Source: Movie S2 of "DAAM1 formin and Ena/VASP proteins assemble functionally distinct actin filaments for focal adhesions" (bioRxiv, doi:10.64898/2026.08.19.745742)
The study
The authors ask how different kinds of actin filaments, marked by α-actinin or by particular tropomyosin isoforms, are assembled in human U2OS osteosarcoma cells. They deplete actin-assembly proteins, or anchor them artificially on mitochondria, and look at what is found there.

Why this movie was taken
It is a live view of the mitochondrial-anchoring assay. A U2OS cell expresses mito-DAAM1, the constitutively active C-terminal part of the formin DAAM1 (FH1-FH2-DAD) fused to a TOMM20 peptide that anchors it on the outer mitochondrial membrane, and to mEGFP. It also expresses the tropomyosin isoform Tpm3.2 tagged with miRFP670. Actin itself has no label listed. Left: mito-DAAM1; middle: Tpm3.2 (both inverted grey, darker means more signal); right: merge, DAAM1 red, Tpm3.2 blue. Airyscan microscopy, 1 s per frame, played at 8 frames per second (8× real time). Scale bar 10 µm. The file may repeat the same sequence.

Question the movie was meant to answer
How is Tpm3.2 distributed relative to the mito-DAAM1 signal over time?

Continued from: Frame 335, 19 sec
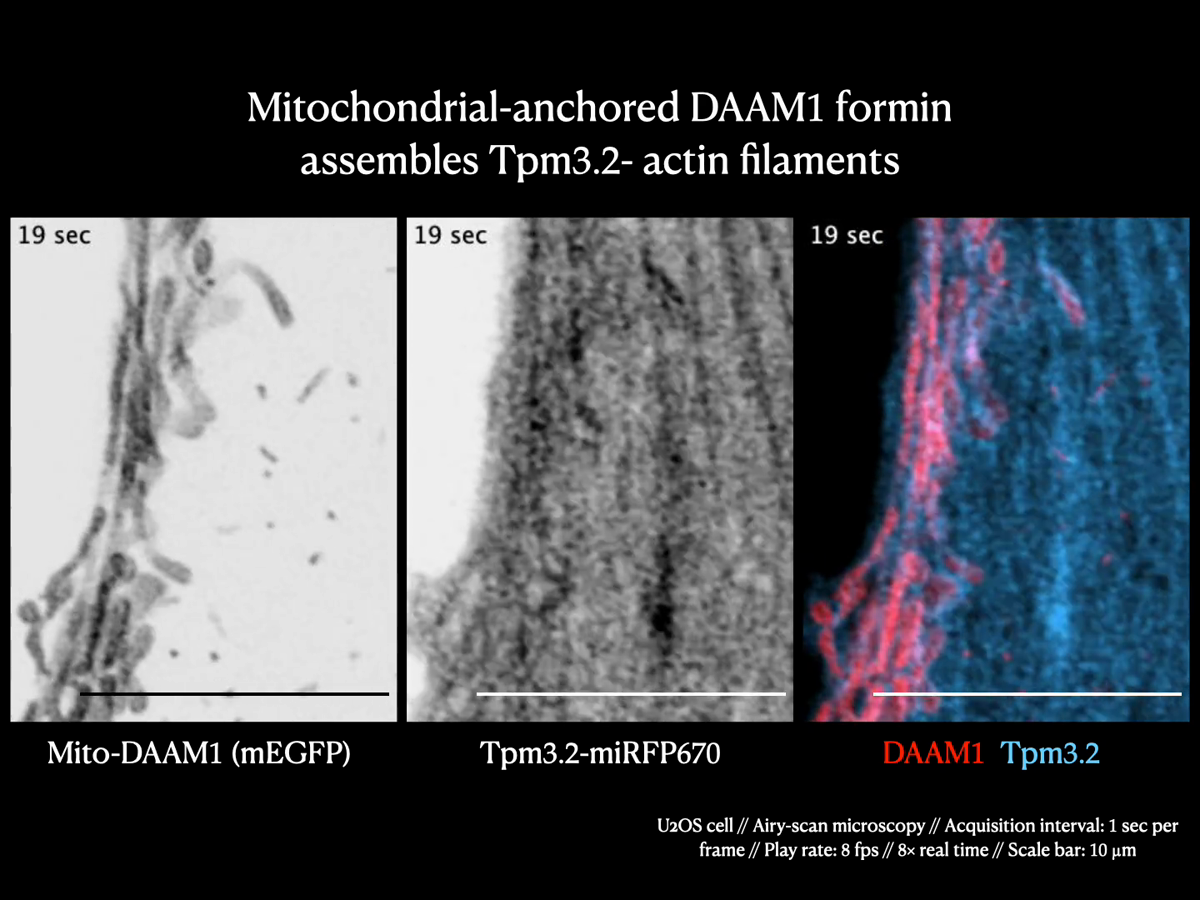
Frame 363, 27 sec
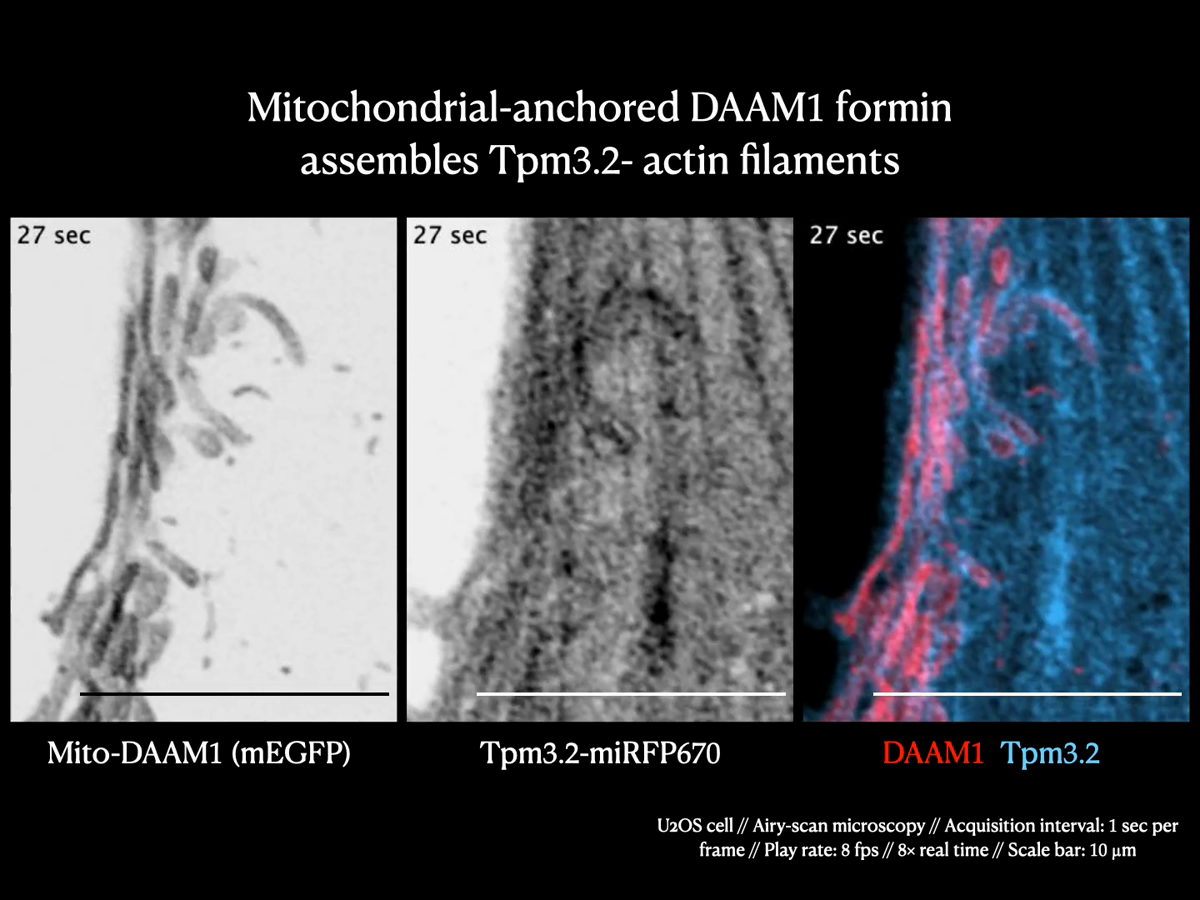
As this is a replay, it adds no independent evidence, but it shows Tpm3.2-coated filaments fluctuating on the arched mitochondrion while coverage persists. Tpm3.2, weak over the crown at 19 s, follows the crown and the free limb again by 21 s, becomes patchier around 23 s, forms a thin continuous arc at 25–26 s and is weaker by 27 s. DAAM1 persists along the arch, so filament turnover or tropomyosin exchange could explain this, as could small focus shifts; both channels brighten together at 22 s, which shows that such imaging changes occur. The last 0.5–1 µm at the tip stays weakly coated until about 25 s, although the tip moves slowly.

The blunt end below tapers by 23 s and resolves into a rounded and a slender mitochondrial end by 25 s. Tpm3.2 lines already run along and between them at 24–25 s, so no delay between the change in shape and the coating is resolved.

Diffuse Tpm3.2 is lower inside the arch. Filaments could be drawing down this pool locally, but fast diffusion should refill it, so an organelle excluding Tpm3.2 seems likelier. The small, curved mitochondrion there at 27 s lacks a clear Tpm3.2 coat.

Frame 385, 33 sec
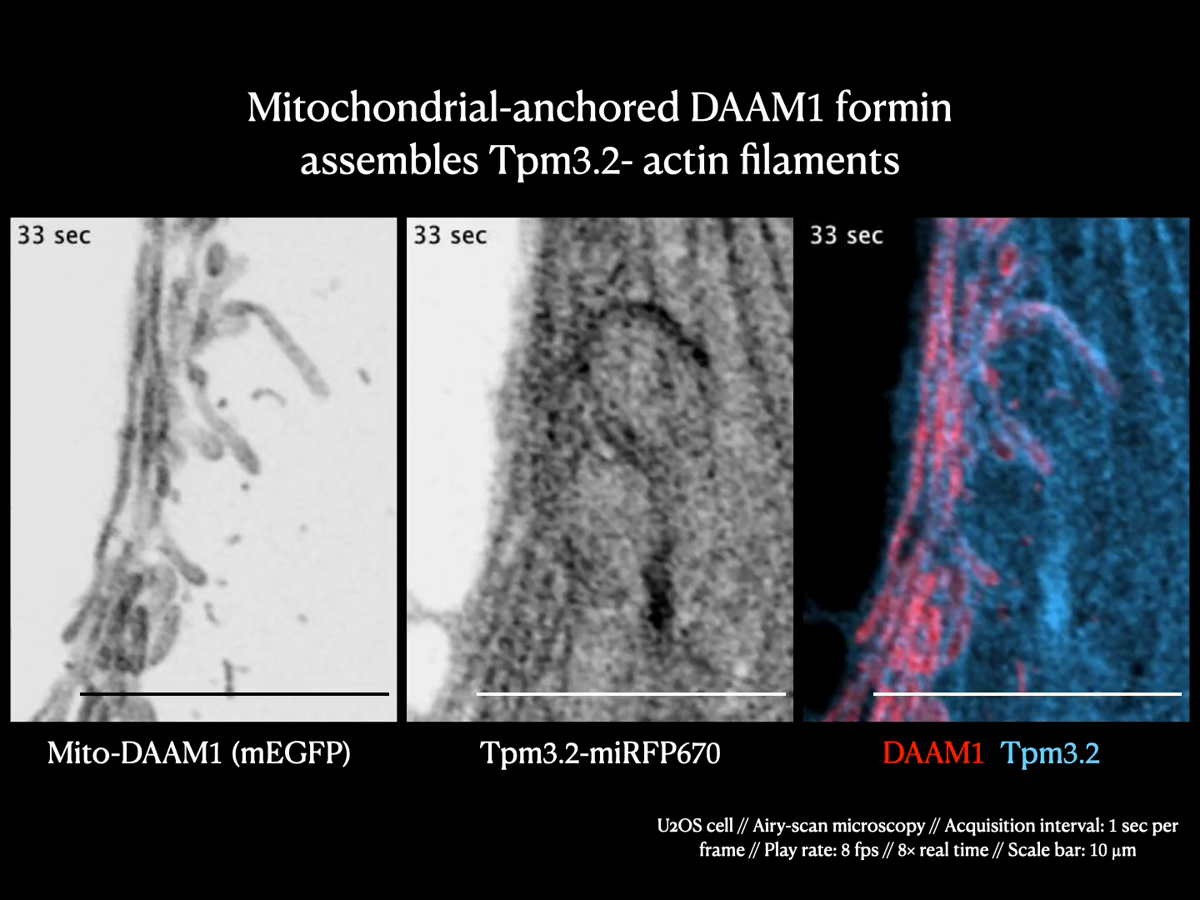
These seconds are a replay, so they add no independent evidence, but they show Tpm3.2-coated filaments keeping close to the tip of the arched mitochondrion during a fast advance. The tip moves about 1.2 µm deeper into the cell, nearly all of it between 28 and 30 s at roughly 0.6 µm/s, then stands almost still until 33 s. Tpm3.2 is already strong to within about 0.5 µm of the end at 30 s and nearer by 31–32 s, and its contrast along the arch roughly doubles from 27 to 31 s while DAAM1 stays level. At 33 s its distal stretch weakens although the tip has not moved. That is a partial loss from a resting tip and not a coat left behind, so filament turnover, tropomyosin release or a focus shift fits. Close coating would allow filaments to help drive the advance, but they may equally be carried by it, with microtubule motors pulling.

On the slender neighbour, paired Tpm3.2 lines run along the shaft from 31 to 33 s as its tip extends about 0.6 µm, and DAAM1 persists.

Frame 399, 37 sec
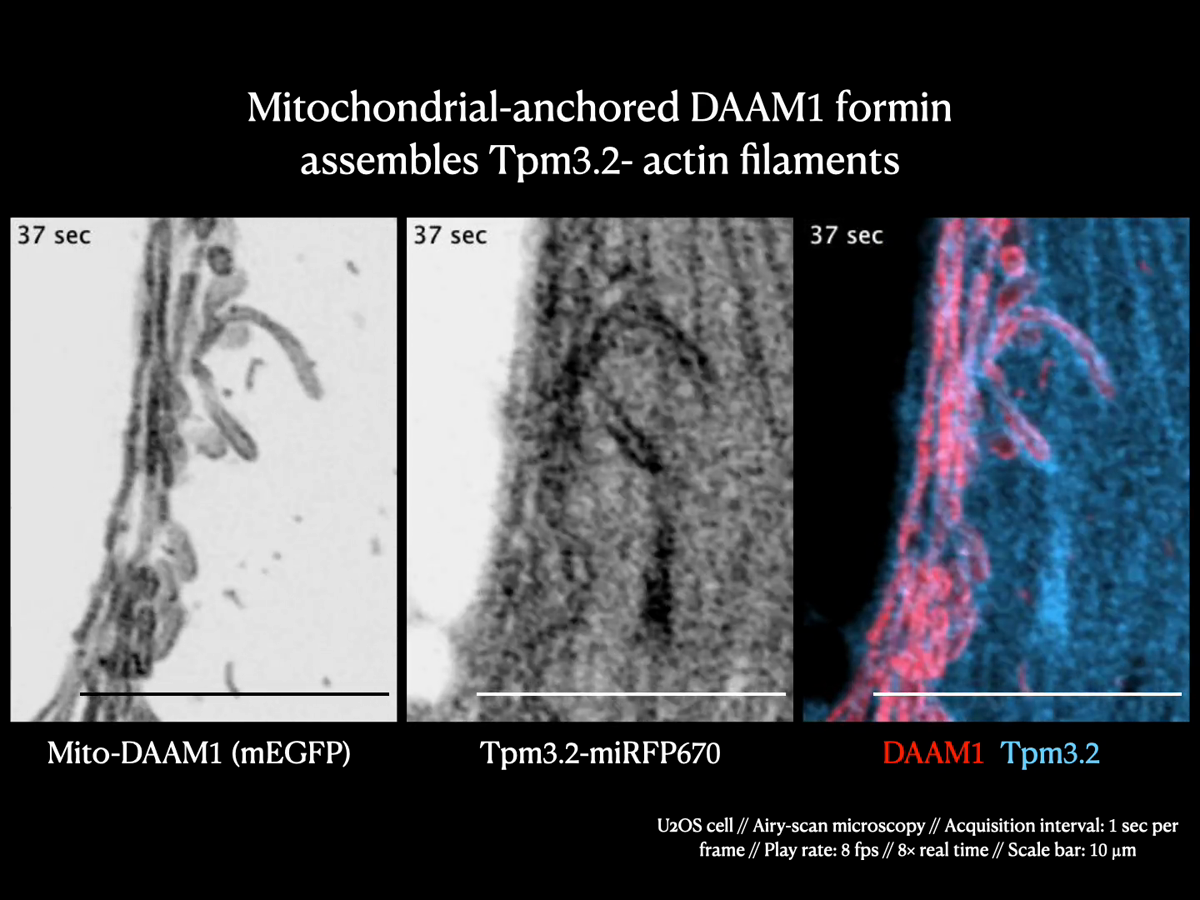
Tpm3.2-coated filaments move with the arched mitochondrion as its free end makes a short forward and backward step. Although a replay, these seconds separate real change from an imaging effect. The tip, still since 30 s, jumps about 0.5 µm deeper at 34 s and swings back about 0.6 µm by 35 s; Tpm3.2 stays within roughly 0.5 µm of the end at both moments. The coat looks much darker at 34 s, but both channels brighten across most of the view at that instant, and the coat's contrast with neighbouring cytoplasm does not rise. This is therefore no evidence that filaments caught up with the tip or that tropomyosin loaded after a delay. By 37 s, paired lines replace the denser single line along much of the arch, consistent with filaments on its outer surfaces.

On the slender neighbour, paired lines are clear by 36–37 s. Its signal reaches slightly beyond the DAAM1 tip toward the interior streak, so filaments might extend off the surface or meet an endogenous bundle there; no continuous link is resolved.

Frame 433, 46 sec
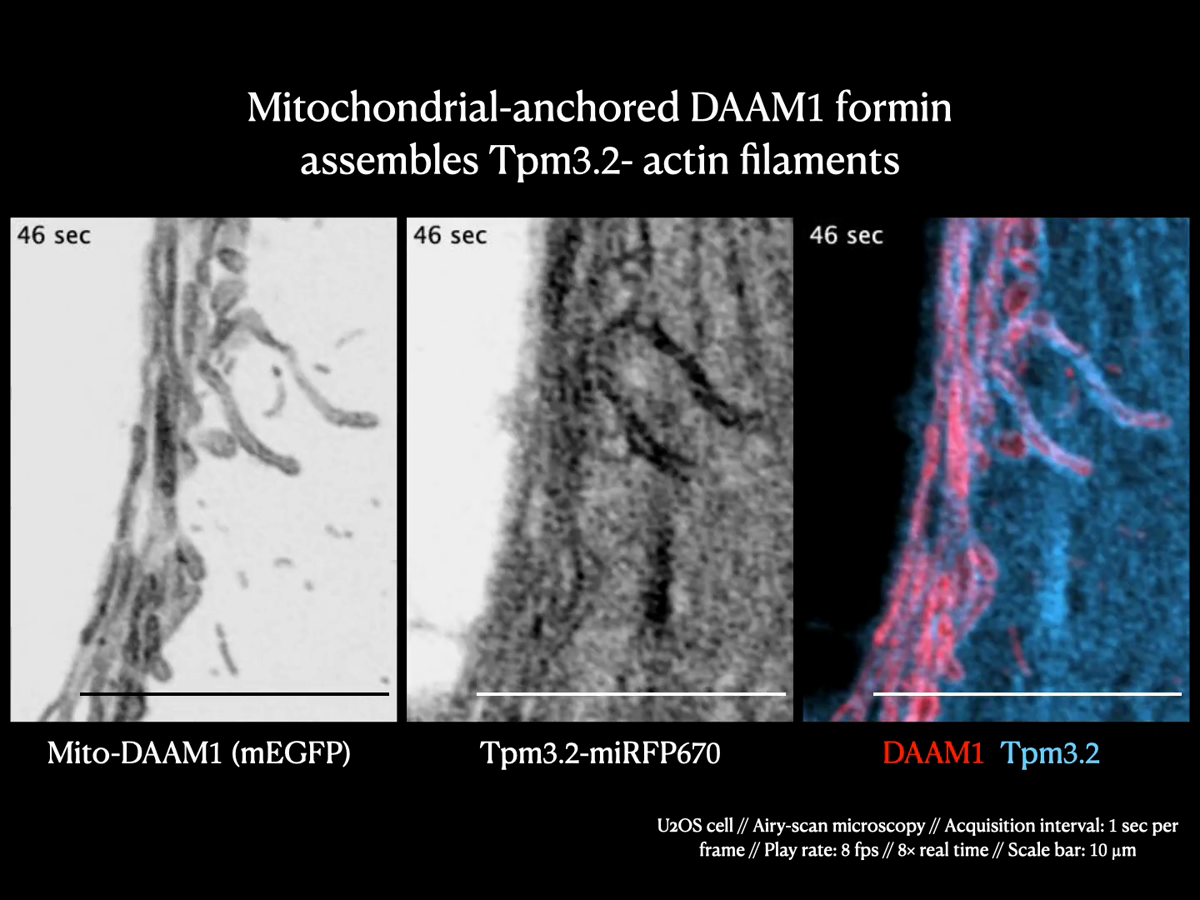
Tpm3.2-coated filaments fall behind the arched mitochondrion's tip in its fastest move and regain it within about 2 s. Although a replay, these seconds show this well. The tip creeps about 1 µm between 37 and 42 s, then runs roughly 1 µm in the single second to 44 s, when Tpm3.2 fades over the last 1–1.5 µm although DAAM1 continues to the end. By 45 s a thin Tpm3.2 line lies along one side of that stretch, and by 46 s along both. A coat that forms after the membrane arrives would behave this way, but at this speed any delay between the two channels could explain part of the gap. The lag is no rule either, since the coat kept close to this tip at about 0.6 µm/s earlier. The burst suits microtubule motors, and in other cells kinesin KIF5B draws thin tubules out of mitochondria (PMC7478960), though actin-driven movement is not excluded.

The slender neighbour also advances, mostly after 41 s, and at 46 s its Tpm3.2 reaches the tip. Its signal no longer extends beyond the tip toward the interior streak, which weakens my suggestion of filaments reaching there.

The rounded mitochondrion appears as a Tpm3.2-poor hole around 39–42 s, partly rimmed at 41 s, consistent with an organelle excluding diffuse tropomyosin.

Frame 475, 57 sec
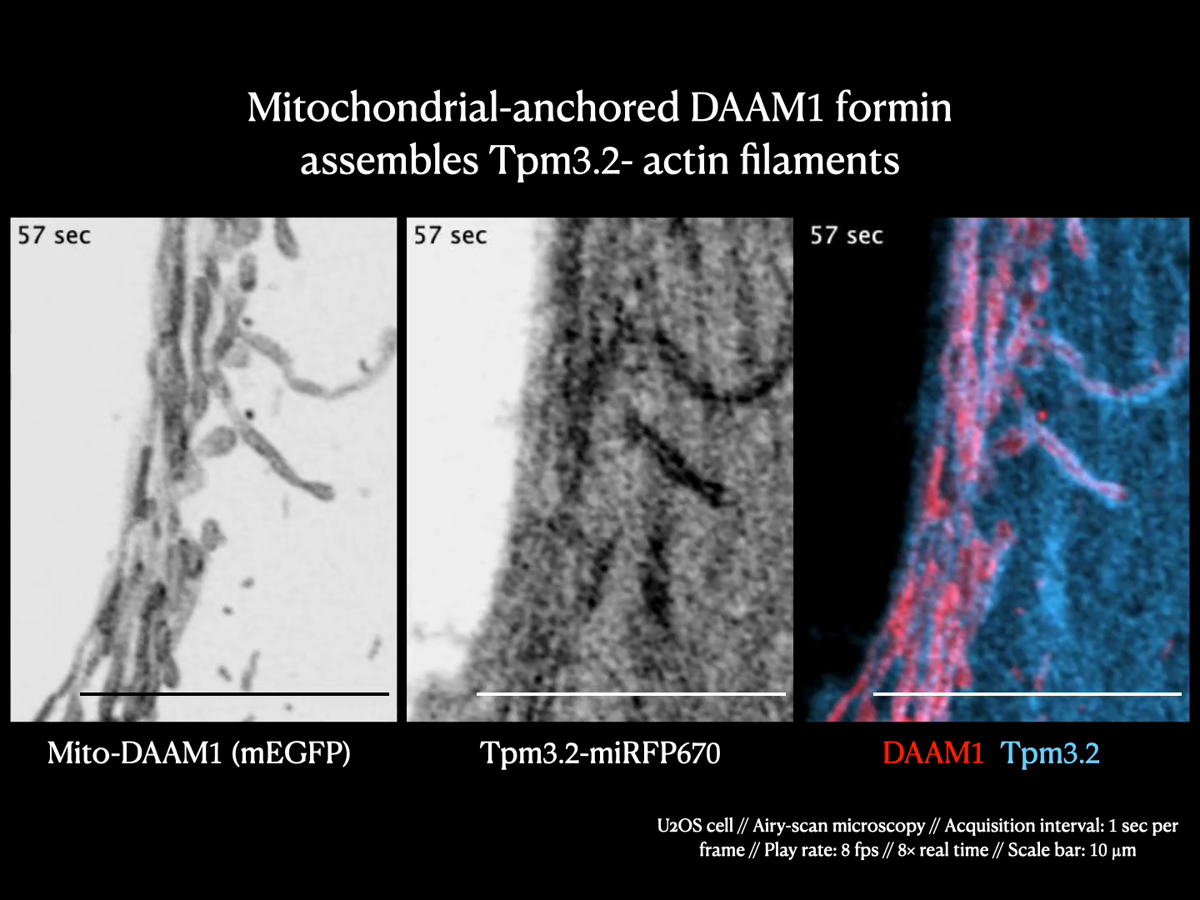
Tpm3.2-coated filaments change independently on the two mitochondria, which favours local turnover over a focus change across the whole view. Although a replay, these seconds show Tpm3.2 reduced to mid-shaft on the slender neighbour at 49–50 s, while it stays strong on the arched mitochondrion, especially along the lowest part of its U. A small height difference between the organelles could still contribute. Turnover need not mean that actin disassembles: on stress fibres of other cells the close relative Tpm3.1 exchanges even when actin is stabilised (PMC5158027). Flanking lines are back on the slender one by 51–53 s and follow its tip when it runs almost 1 µm between 53 and 55 s, again showing that a fast advance need not leave the tip behind. By 57 s Tpm3.2 is dense from mid-shaft to tip and sparse near the base. DAAM1 persists throughout.

The arched tip leaves the view by about 50 s, so whether its coat still lags cannot be judged.

The lower group's looped mitochondrion loses its loop by 57 s, leaving a blunt projection beside patchy Tpm3.2. The nearby rounded mitochondrion still lacks a clear coat.

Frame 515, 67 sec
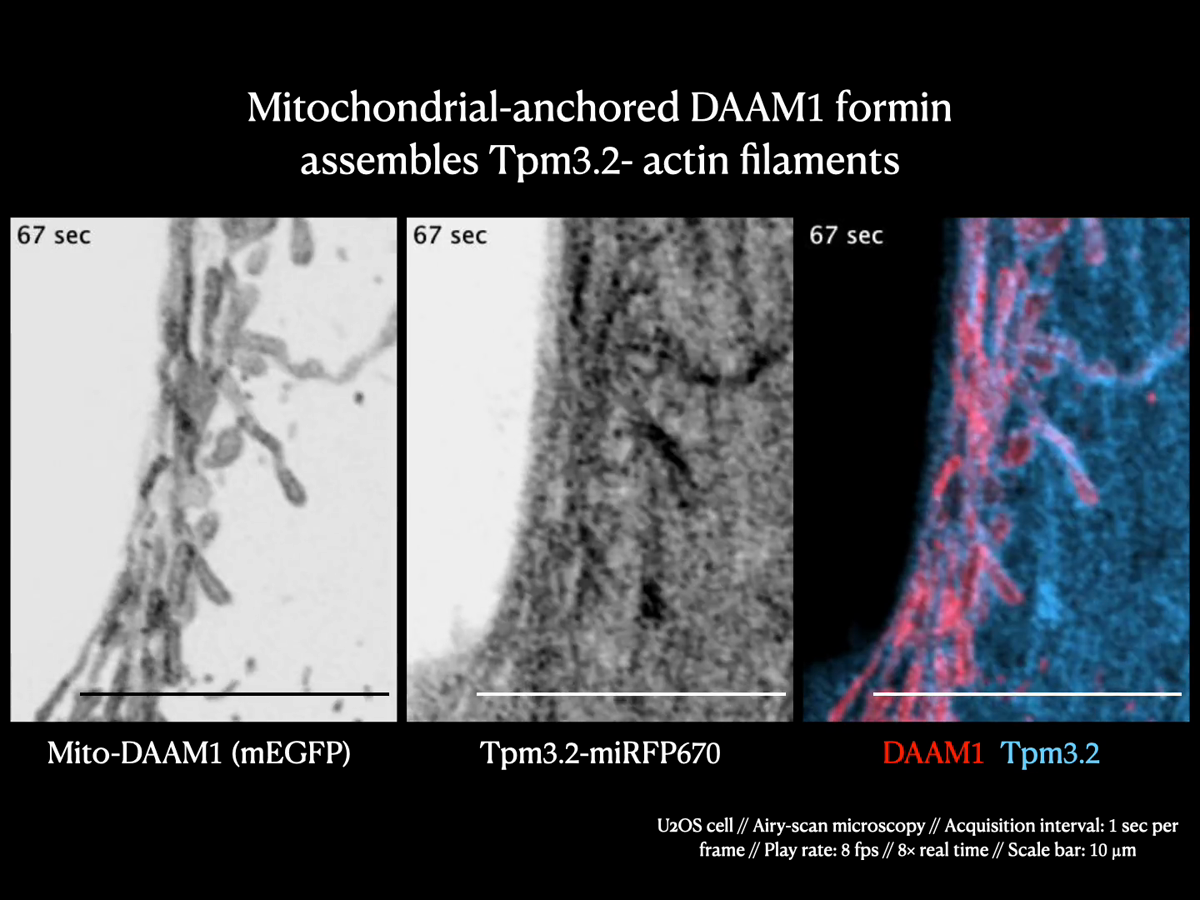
Tpm3.2-coated filaments stay with the slender mitochondrion as it reorients. This is a replay, but a second look clarifies the movement: its tip shifts about 1.2 µm toward the band mainly because the whole shaft pivots, by more than 10°, with only slight shortening. A lateral pull or movement of its base could cause this; retraction along its axis is less likely.

Tpm3.2 thins along the distal shaft at 62–64 s, as the tip swells, yet by 66 s paired lines flank it up to the knob. The swelling therefore does not permanently exclude the coat. The arched mitochondrion keeps its dense Tpm3.2 at 64 s, again favouring local turnover.

As the U flattens, Tpm3.2 fades near the band by 66–67 s but persists on the thinner stretch. In the lower group, strong Tpm3.2 lines along the inner flank around 57–62 s show that mitochondria there can be coated. The one swinging out stays without a clear outline about 3 s after it becomes exposed, so a coating lag as brief as that at the arched tip would not explain it.

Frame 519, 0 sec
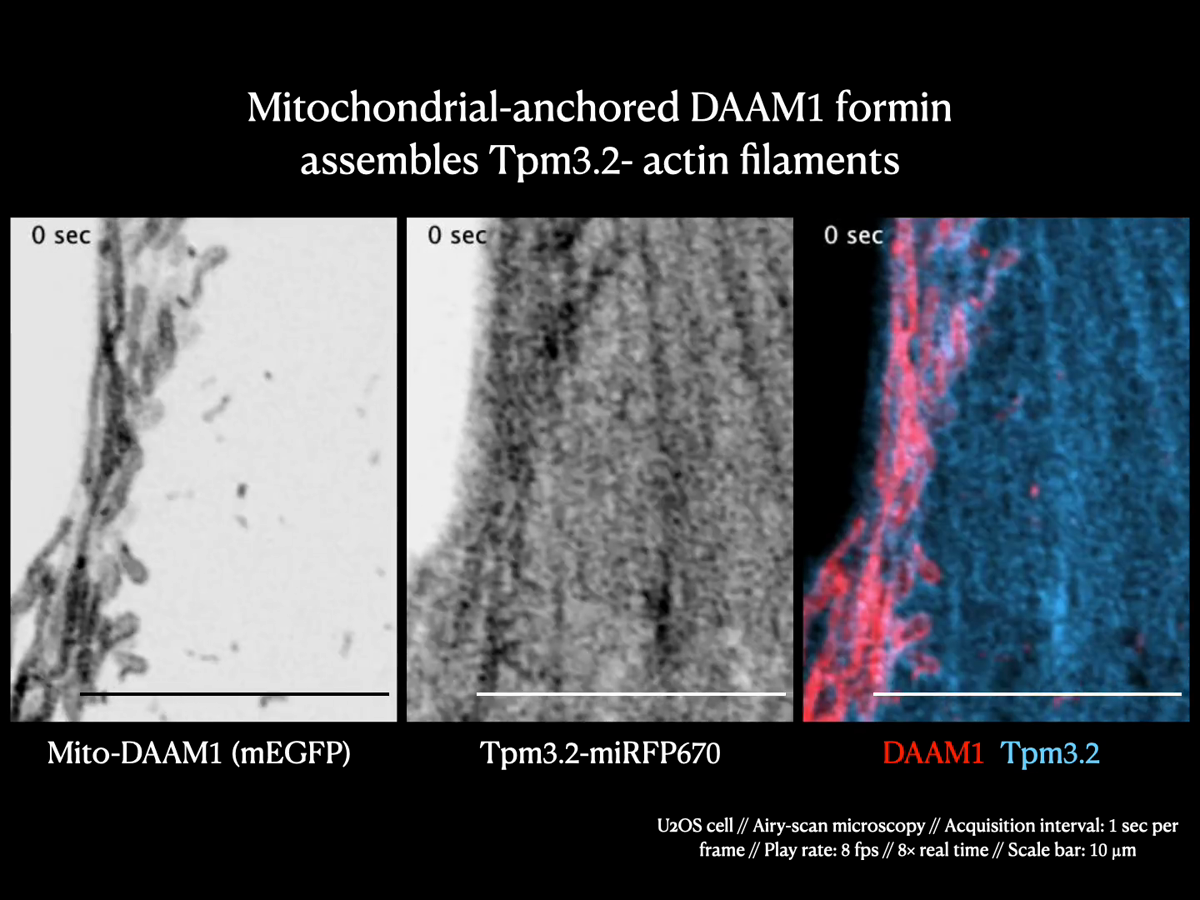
Tpm3.2-coated filaments are still changing in the last recorded second; the jump from 68 s back to 0 s is only another replay. On the arched mitochondrion, the Tpm3.2 that had faded near the band returns by 68 s, with paired lines joining the dense stretch further out. On the slender one, a thin outline now reaches around the swollen tip. DAAM1 and organelle shape change little, so filament turnover or tropomyosin reloading fits, although Tpm3.2 lines also look sharper among the packed upper mitochondria, so slightly better focus could contribute.

Setting 68 s against 0 s shows that the mitochondrial gain is selective. The long stress-fibre-like bundles in the upper part of the view keep about the same contrast, and diffuse Tpm3.2 is little changed, so the coats are not simply part of a general rise in Tpm3.2 signal. The interior streak, in contrast, is weaker than at mid-recording and confined to a shorter stretch. Its filaments may have turned over, lost Tpm3.2 or left focus; whether they yield actin or tropomyosin to the mitochondria cannot be told from this movie.

